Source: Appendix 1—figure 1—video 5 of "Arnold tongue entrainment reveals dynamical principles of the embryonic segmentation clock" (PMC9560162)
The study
The authors culture the tailbud tip (posterior presomitic mesoderm) of E10.5 mouse embryos as a flat "2D-assay" in a microfluidic chip, give periodic drug pulses, and test how the segmentation clock (free-running period about 140 min) responds.

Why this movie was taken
It maps the rhythm pixel by pixel, rather than averaged over the sample. The tissue is exposed to 2 µM DAPT, a Notch signalling inhibitor, in 30-min pulses every 130 min. Left: LuVeLu, a fluorescent Notch-activity reporter driven by the Lfng promoter (grey). Middle: local oscillation period from wavelet analysis, colour scale 100 (dark blue) to 250 (yellow), in min. Right: local oscillation phase, scale -3 to 3 (blue negative, brown-red positive), apparently radians. Uniform background in the maps is masked. Wavelet values are less reliable near the start and end. The small square at upper left may mark drug pulses; this is not stated. The assay's centre corresponds to posterior tissue. Confocal z-projections every 10 min; clock in hh:mm, 00:00 to 19:50. Scale bars 150 µm.

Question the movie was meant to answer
How are oscillation period and phase distributed across the tissue during periodic drug pulses, and do these distributions change over time?

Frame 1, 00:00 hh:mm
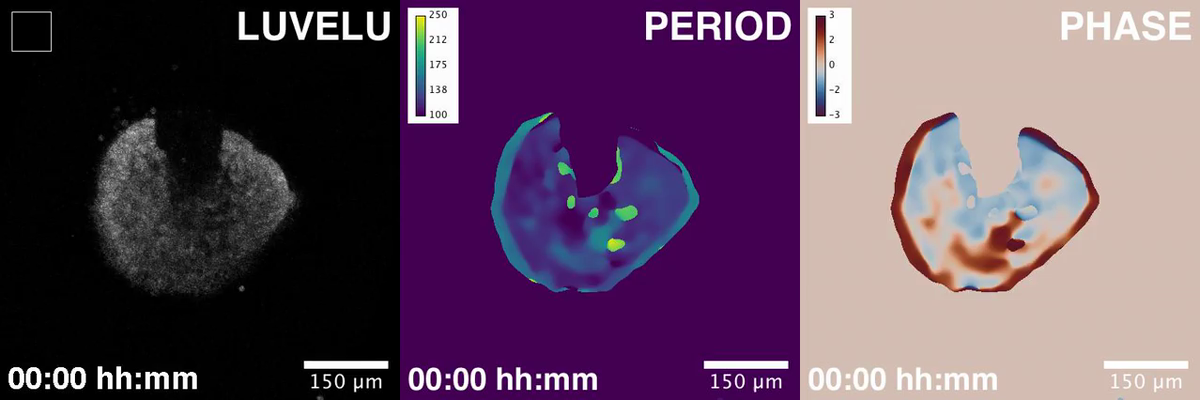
The tissue is a flattened tailbud tip whose posterior presomitic mesoderm cells each carry a segmentation clock. In this clock, Notch activation by neighbouring cells drives targets such as Lfng and Hes7, and delayed negative feedback shuts them off again. Notch signalling also couples neighbours, keeping them in step: in re-aggregated presomitic cells, continuous 2 µM DAPT prevented synchronization although single cells kept oscillating (PMC4752819). In the embryo, these rhythms slow toward the anterior and sweep forward as waves that time somite formation. LuVeLu reports Lfng promoter activity through an unstable fluorescent protein, so it can fall as well as rise each cycle. DAPT blocks γ-secretase, preventing release of the Notch intracellular domain. Pulses every 130 min therefore test whether a roughly 140-min clock can be pulled to a slightly faster rhythm.

At the start, LuVeLu is active throughout the horseshoe-shaped explant, nearly twice as bright in the two flanks as in the center, with no clear wave visible in this single frame. Most interior cells have periods of roughly 110–140 min, and the flanks sit near phase zero, but a patch between the center and the edge opposite the notch is well ahead in the cycle, so synchrony is incomplete. The rim maps to longer periods and up to nearly half a cycle's difference. That could reflect distinct peripheral cells, but wavelet estimates are weak at the start, and the scattered long-period islands are probably unreliable too.

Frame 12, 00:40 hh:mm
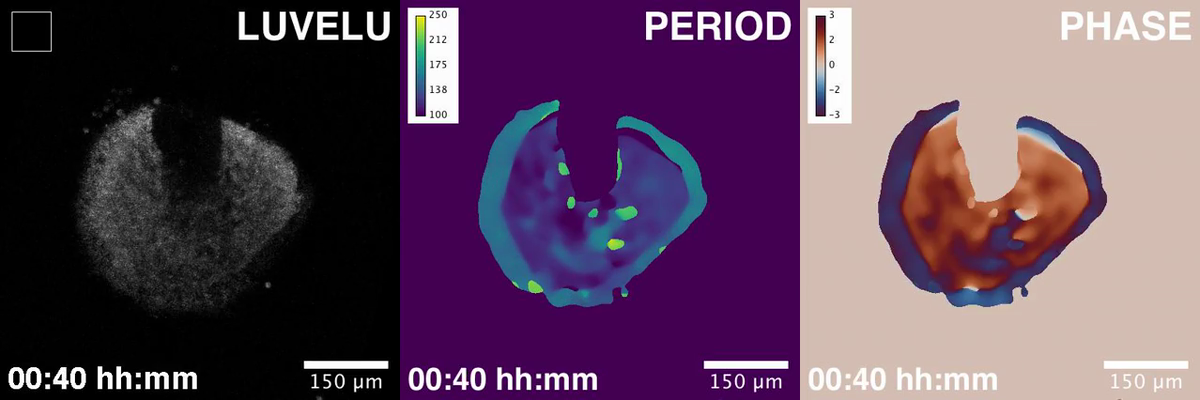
The clock advances through about a third of a cycle in most cells: the flanks climb from near zero to about +1.8 to +2.3. About 2 rad in 40 min is the pace of a roughly 120-min rhythm, which agrees with the interior period map and is somewhat faster than the 140 min typical of this clock. LuVeLu dims by roughly 10–20% in the flanks and center, as expected if phase zero is near the reporter peak: negative feedback probably silences Lfng while the unstable reporter decays. The square stays empty, so nothing here ties the decline to DAPT.

The patch opposite the notch keeps its lead and reaches the +3/−3 boundary, which is continuous progress into the next cycle, not a reset. It dims least, as expected for cells already close to their trough. Neighbours advance alongside it, so the phase offset persists, and the interior period map barely changes.

The explant also spreads outward, probably by cells crawling over the substrate. The long-period rim widens from a nearly fixed inner border, so its different phase probably reflects tissue entering previously empty pixels, weakening my earlier suggestion of distinct peripheral cells.

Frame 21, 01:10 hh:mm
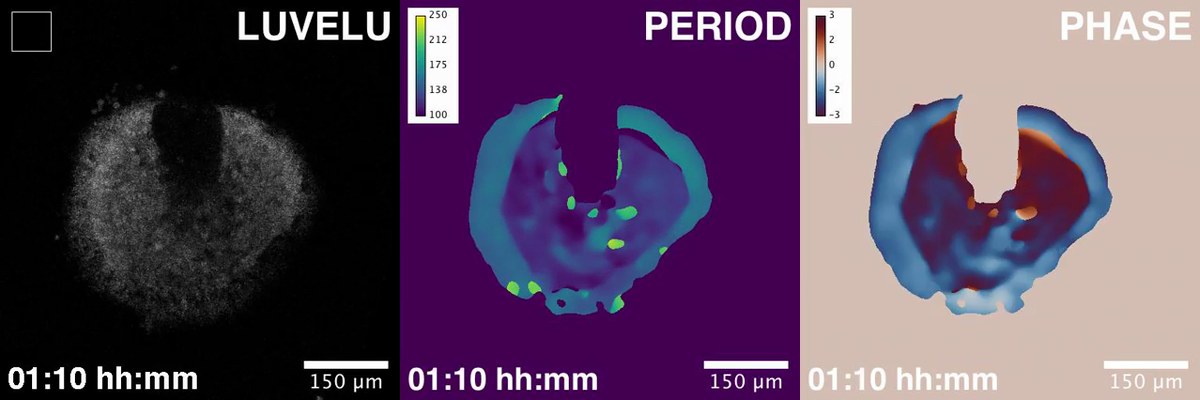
Most presomitic cells reach the trough of their clock cycle, where feedback repression should be strongest and Lfng transcription lowest. Interior phase climbs to around ±3: the left flank and center have already wrapped to about −2.6, and the right flank is just doing so. LuVeLu bottoms out in the flanks around 00:50–01:10, which again puts the trough opposite phase zero. It stays brighter in the flanks than in the center, so the low point is not an off state, perhaps because residual reporter remains or cells within the thickness are out of step.

The leading patch opposite the notch moves to about −1.8, where repression is probably lifting, and its LuVeLu has begun a slight rise of about 10% from its own earlier minimum. Leading and lagging cells advance at similar rates, and the interior period map barely changes, so coupling has not visibly erased their offset. The square stays empty, with no sign of a drug-induced phase jump.

The explant keeps spreading, and its rim advances too while retaining its longer period.

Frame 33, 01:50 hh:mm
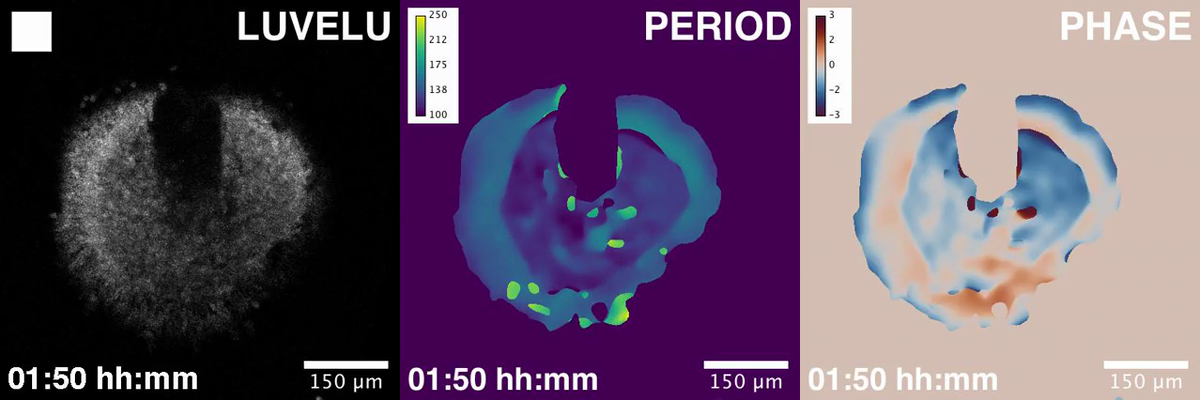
The presomitic cells leave their trough and complete most of a new rise in Notch-driven Lfng transcription. Phase moves from around ±3 to about −0.5 in the left flank and center and about −1.2 in the right flank. LuVeLu brightens in the flanks by roughly 10–25%, as expected when Hes/Lfng-type repressors decay and the promoter reopens. The spreading rim, which is bright, now crosses zero, supporting my reading that zero lies near the reporter peak.

The patch opposite the notch remains ahead, at about +0.3 and up to +1 nearest the edge, while the right flank and the tissue bordering the notch lag. Peak activity is therefore staggered across the tissue, not simultaneous.

The square fills at 01:40 and stays filled, probably marking a DAPT pulse. LuVeLu was already rising and is still at or approaching its peak, so the pulse did not start this rise. Drug entry, loss of existing Notch intracellular domain and reporter decay could all delay a response. Phase advances smoothly with no jump, although wavelet smoothing could blur one, and the interior period map is almost unchanged.

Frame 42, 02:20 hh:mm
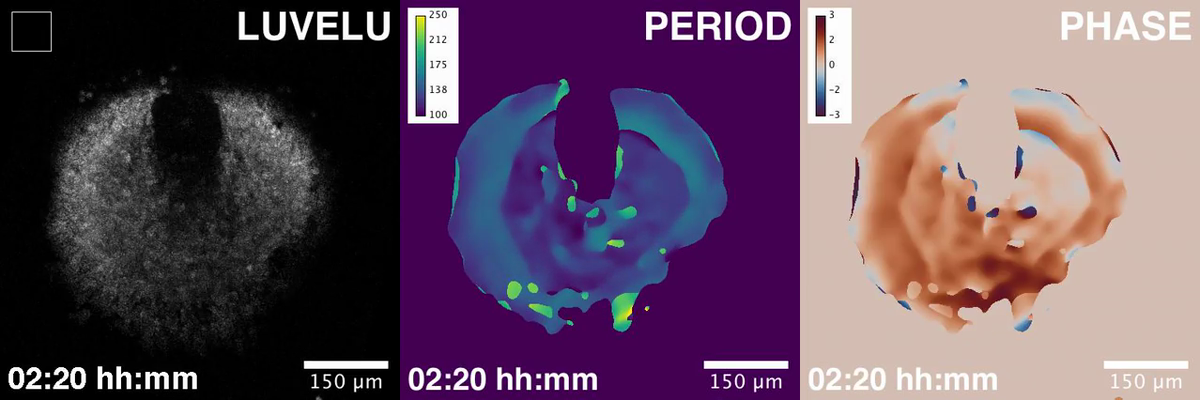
The presomitic cells pass through their Lfng peak at different times. The leading patch opposite the notch advances from about +0.3 to about +1.9, so feedback repression has probably begun there. The center and left flank cross zero and reach about +1.1, and LuVeLu in the left flank has already started to fall. The lagging right flank only now passes zero, to about +0.4, and its LuVeLu holds near its maximum, which again places zero near the reporter peak.

The square empties at 02:20 after about 40 min, roughly fitting the 30-min pulse at this sampling. Between 01:40 and 02:20 cells advance about 2.1 rad, the same roughly 120-min pace as before the pulse, and leaders and laggards remain about 1.5 rad apart. One pulse therefore has not visibly aligned or delayed them. Any fall in LuVeLu caused by DAPT would be hard to separate from the decline already due, and the period map stays nearly unchanged.

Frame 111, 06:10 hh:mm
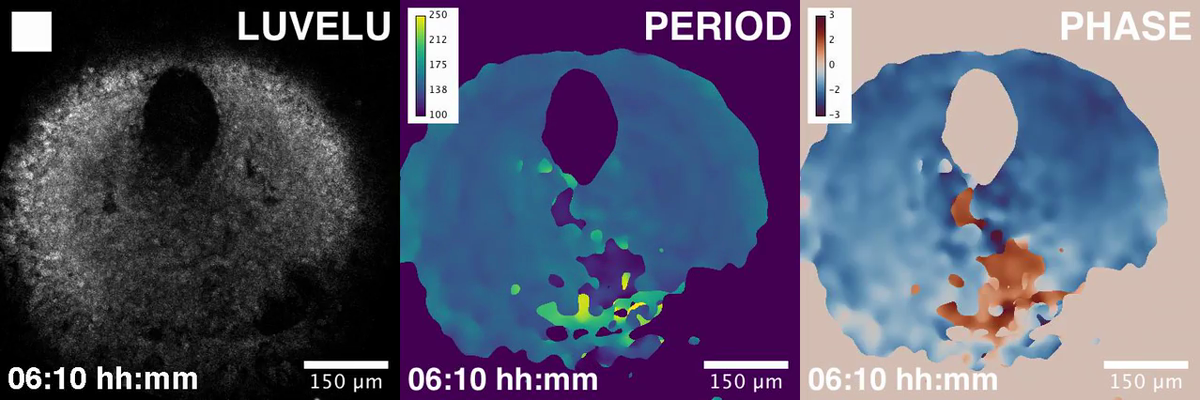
The clock slows, and the two flanks fall into step. After about 1.6 cycles both flanks and the rim sit at about −1.2 to −1.5, with LuVeLu rising; tissue closing around the notch is a little behind. The left flank led the right by about 0.7 rad at 02:20 and 0.5 rad at 04:10, but by 06:10 the gap has nearly gone. Periods even out at roughly 140–150 min as the faster interior areas slow from about 120 min, so the tissue moves away from 130 min, not toward it. LuVeLu peaks fit this: in the inner left flank the peak near 03:50 is followed by one expected well over two hours later.

The square fills again at 03:50 and 06:00, fitting 130-min pulses. Both times most cells are on the rising side of their cycle, the second time at an earlier point. Repeated DAPT could be delaying and aligning cells by giving them a common cue. A mock-pulsed explant from the same study stays near 130 min over these hours, so the slowing may be a drug effect, but its flanks are also in step, so alignment does not require DAPT. Sample differences and wavelet smoothing could contribute.

A dim group between the center and the edge opposite the notch, with short-period patches beside long-period islands, escapes this. It keeps a period near 115 min, so its lead grows to nearly half a cycle, and overall coherence does not improve. Its weak oscillation makes the phase uncertain. Meanwhile the spreading flanks meet and enclose the notch.

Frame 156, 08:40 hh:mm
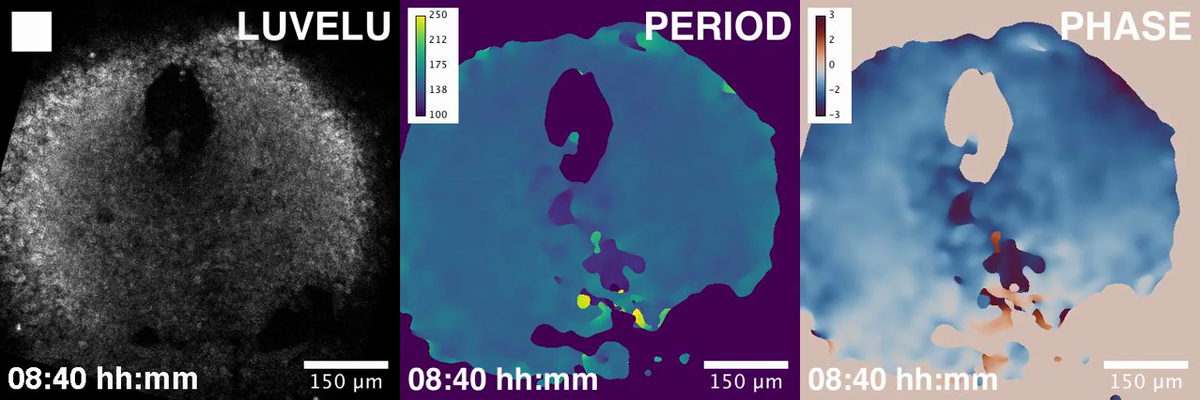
The main presomitic population completes one round of Notch activation and repression together. LuVeLu peaks near 06:30–07:00, dims by 07:50 and rises again by 08:40, while most phases return to about −1 to −2 after 150 min. That implies a period near 145–150 min, matching the increasingly uniform map and still slower than the drug rhythm. The pulse beginning at 08:10 finds many cells near the trough, earlier in their cycle than at 06:00, so the clock appears coherent but not yet locked to DAPT. The tissue opposite the notch still leads the rim on the right side of the enclosed gap by nearly 2 rad.

The small patch between the center and the edge opposite the notch runs faster, at about 115 min, and gains roughly another 1.5 rad. It now nears ±3, so it could rejoin the majority by lapping it. Surrounding short- and long-period islands shrink, perhaps because neighbours recruit these cells, though their rhythm remains poorly measured. Cells also begin to occupy the enclosed gap, and this ingrowth joins the map at a phase similar to the surrounding tissue.

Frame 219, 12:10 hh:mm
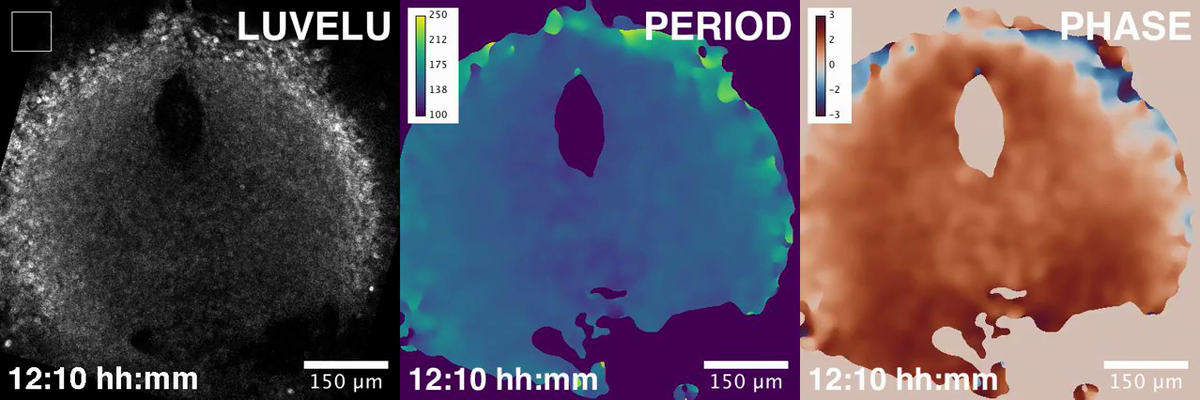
The interior presomitic cells now keep nearly a single rhythm while the outer cells slow and fall behind. After about one and a half cycles, most of the interior sits near +1.5 and LuVeLu is falling there. The fast patch opposite the notch has rejoined the majority as anticipated: about a radian behind at 09:50, it has nearly caught up by 12:10, and the long-period islands have vanished. Its faint LuVeLu trough near 10:20 also coincides with that of the majority. Notch coupling, shared DAPT pulses or both could be recruiting these cells, although wavelet smoothing also favors uniformity.

Interior periods shorten to roughly 135–140 min. The pulse beginning at 10:20 finds cells at the trough, about half a radian earlier in their cycle than at 08:10. That drift is smaller than the 0.8 rad before it, suggesting an approach to entrainment but not proven locking.

Peripheral cells map to about 150 min, and up to 190 min beside the enclosed gap, where the right rim lags by up to half a cycle, so Notch activity peaks later there and LuVeLu stays bright. With the center representing posterior tissue, this resembles anterior slowing, also reported at the periphery of untreated 2D cultures (PMC4752819), though poorly sampled edge pixels may exaggerate it. Ingrowth also narrows the enclosed gap.

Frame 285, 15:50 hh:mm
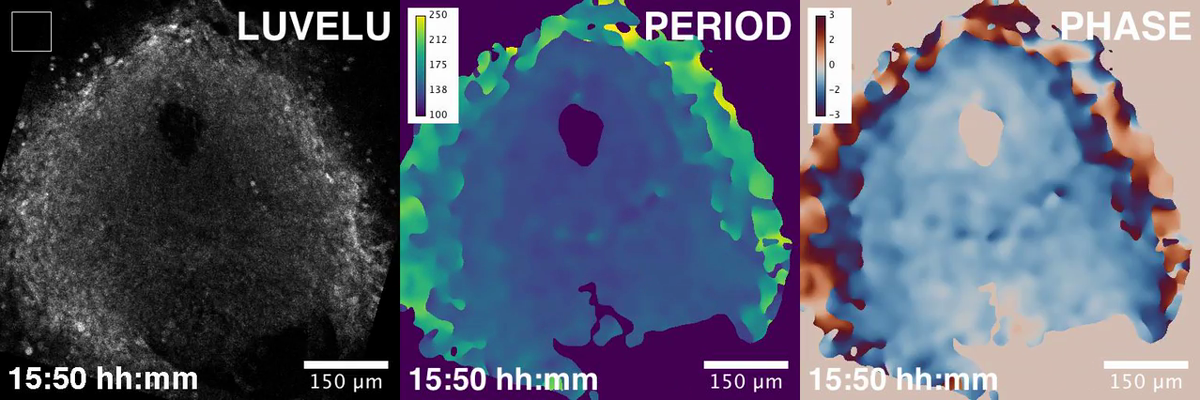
The interior presomitic cells now cycle almost as one, and close to the drug rhythm, while the outer cells break away from it. Over a little more than one and a half cycles, interior phase goes from +1.5 to about −1. It takes 140 min to go from about −1.2 at 13:30 to slightly past the same point now, giving a period near 135 min; LuVeLu itself peaks near 13:40 and again near 15:50. The 14:40 pulse meets cells at about +2, while LuVeLu is low and falling. That is about 0.6–0.9 rad earlier than two pulses before, or roughly 0.4 rad per pulse against about 0.8 between 06:00 and 08:10, so the drift is slowing, consistent with entrainment.

The slow rim widens inward and much of it maps to about 170–210 min. The peak reaches the interior slightly before the flanks, and parts of the edge lag by half a cycle or more while LuVeLu stays bright. This strengthens the resemblance to anterior slowing as cells approach differentiation. The rim's patchy phases could reflect failing coupling or poor edge estimates. Small lagging interior spots stay fixed in place, probably where oscillation is weak. The enclosed gap keeps narrowing.

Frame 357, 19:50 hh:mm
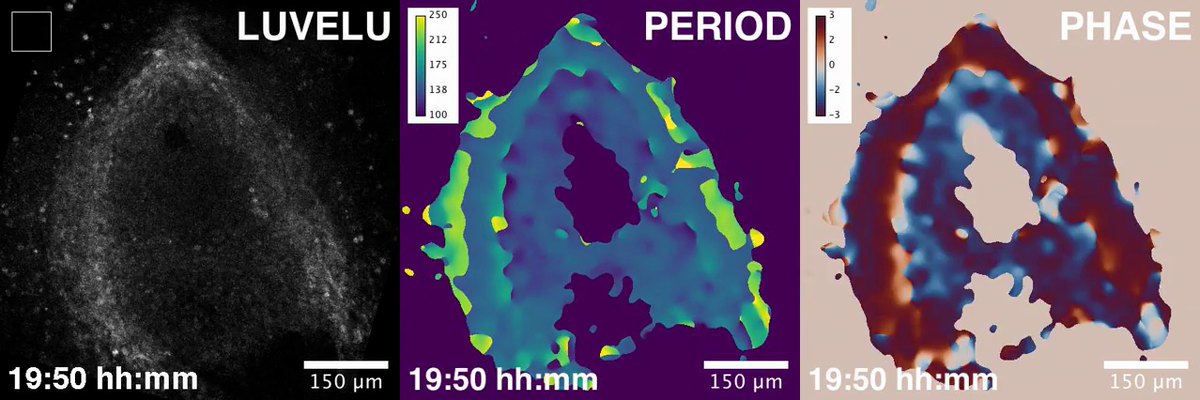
The interior clock now runs close to the DAPT rhythm, nearly phase-locked but still slipping a little. Most interior cells go from about −1 at 15:50 back to near −1 just after 18:00, a period of about 135 min. The 16:50 and 19:00 pulses find them at about +1.9 and +1.7, against +2.1 at 14:40, a slip of only about 0.2 rad per pulse. LuVeLu agrees without relying on the wavelet maps: each interior trough now comes about 10–20 min after a pulse begins. That stable timing supports entrainment, although DAPT pulses could also deepen those troughs directly, and the period map grows patchy where it is least reliable near the end.

Each peak still moves outward: interior cells cross zero around 18:20, while much of the flanks follows by about 18:40 or later. LuVeLu shrinks to a narrower horseshoe as the outer tissue dims. These cells could be leaving the oscillating state as they differentiate. In sister cultures pulsed every 170 min, a Mesp2 reporter turns on in the outer tissue by about 17 h, with or without DAPT. Retraction or poorer imaging could contribute.

Central, posterior-like cells also become too dim to map. The blank is smallest near their peak and grows each cycle, while the real gap narrows, so it probably reflects weakening reporter oscillations, or possibly bleaching, not cell loss.

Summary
Each presomitic cell runs a clock in which Notch switches on targets such as Lfng, and delayed repression shuts them off. LuVeLu follows this rise and fall, and Notch also couples neighbours. At 00:00–02:20 interior cells oscillate at roughly 110–140 min but out of step, with leaders about 1.5 rad ahead. The first DAPT pulse (01:40) causes no visible phase jump or change of pace. By 06:10 the flanks fall into step while the interior slows to about 145 min, except for a weak group opposite the notch that keeps about 115 min, laps the majority and rejoins it by about 12:10. Interior period then shortens to 135–140 min by 12:10 and about 135 min after 15:50. Pulses first meet rising cells (about −1 at 01:40 and 03:50), then progressively earlier stages, and the slip shrinks from about 0.8 rad per pulse (06:00 to 08:10) to about 0.2 (14:40 to 19:00, near +2 and falling). From 12:10 outer cells slow to about 150–200 min, so peaks move outward. By 19:50 the outer tissue has dimmed and the active horseshoe has narrowed.

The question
Mostly answered for distribution, only partly for the drug's role. Both distributions change. Period begins patchy, becomes nearly uniform in the interior (06:10 to 12:10) and approaches the drug rhythm, while a slower rim develops (12:10 to 19:50). Phase begins with separate leading and lagging regions, becomes largely shared in the interior by 12:10, then keeps an interior-to-edge lag. So near-entrainment does not require every cell to share one phase. The square fills every 130 min from 01:40, fitting drug timing. The study's mock-pulsed (DMSO) explant helps: its flanks are in step by 02:20 without drug, so synchrony there needs no DAPT, and its outer cells also slow, with strong waves, so the period gradient is not made by the drug. Its early rhythm is about 130 min by itself, so a period near 130 min alone proves little. However, its central and inner-flank LuVeLu troughs slip later against the pulses by growing amounts after about 13 h, whereas in the DAPT interior they stay 0–20 min after each pulse onset from 10:20. That favors entrainment, with one explant per condition. Start and end maps, and weak or edge pixels, are least reliable.

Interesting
1. The fast group opposite the notch rejoins by lapping, not by slowing in place. It may be weakly coupled until neighbours or DAPT capture it. Confidence is low to moderate: its faint LuVeLu peaks also come faster, but its oscillation is weak. Test with single-cell tracking of a nuclear marker, with and without pulses, and with reduced Notch coupling.

2. The clock first slows to about 145 min, then speeds up, and its pulse-relative phase drifts from rising to falling before nearly settling at about +1.7 to +2. This may be the approach to a stable entrainment phase, with early pulses delaying the clock. Confidence is moderate, since the slip has not reached zero and pulses could directly lower LuVeLu. Test with more cycles, different starting phases, other pulse periods and a reporter outside the Notch pathway.

3. Central LuVeLu weakens each cycle while outer cells slow and then dim. The outer cells may be differentiating: in sister cultures pulsed every 170 min, a Mesp2 reporter turns on in outer tissue by about 17 h with or without DAPT. The center may be losing reporter amplitude or falling out of step among its cells. Confidence is moderate for the pattern and low for the cause, because bleaching, thickness or imaging could contribute. Test with a constitutive nuclear marker, staining for Tbx6, Mesp2 and T, and a second clock reporter.

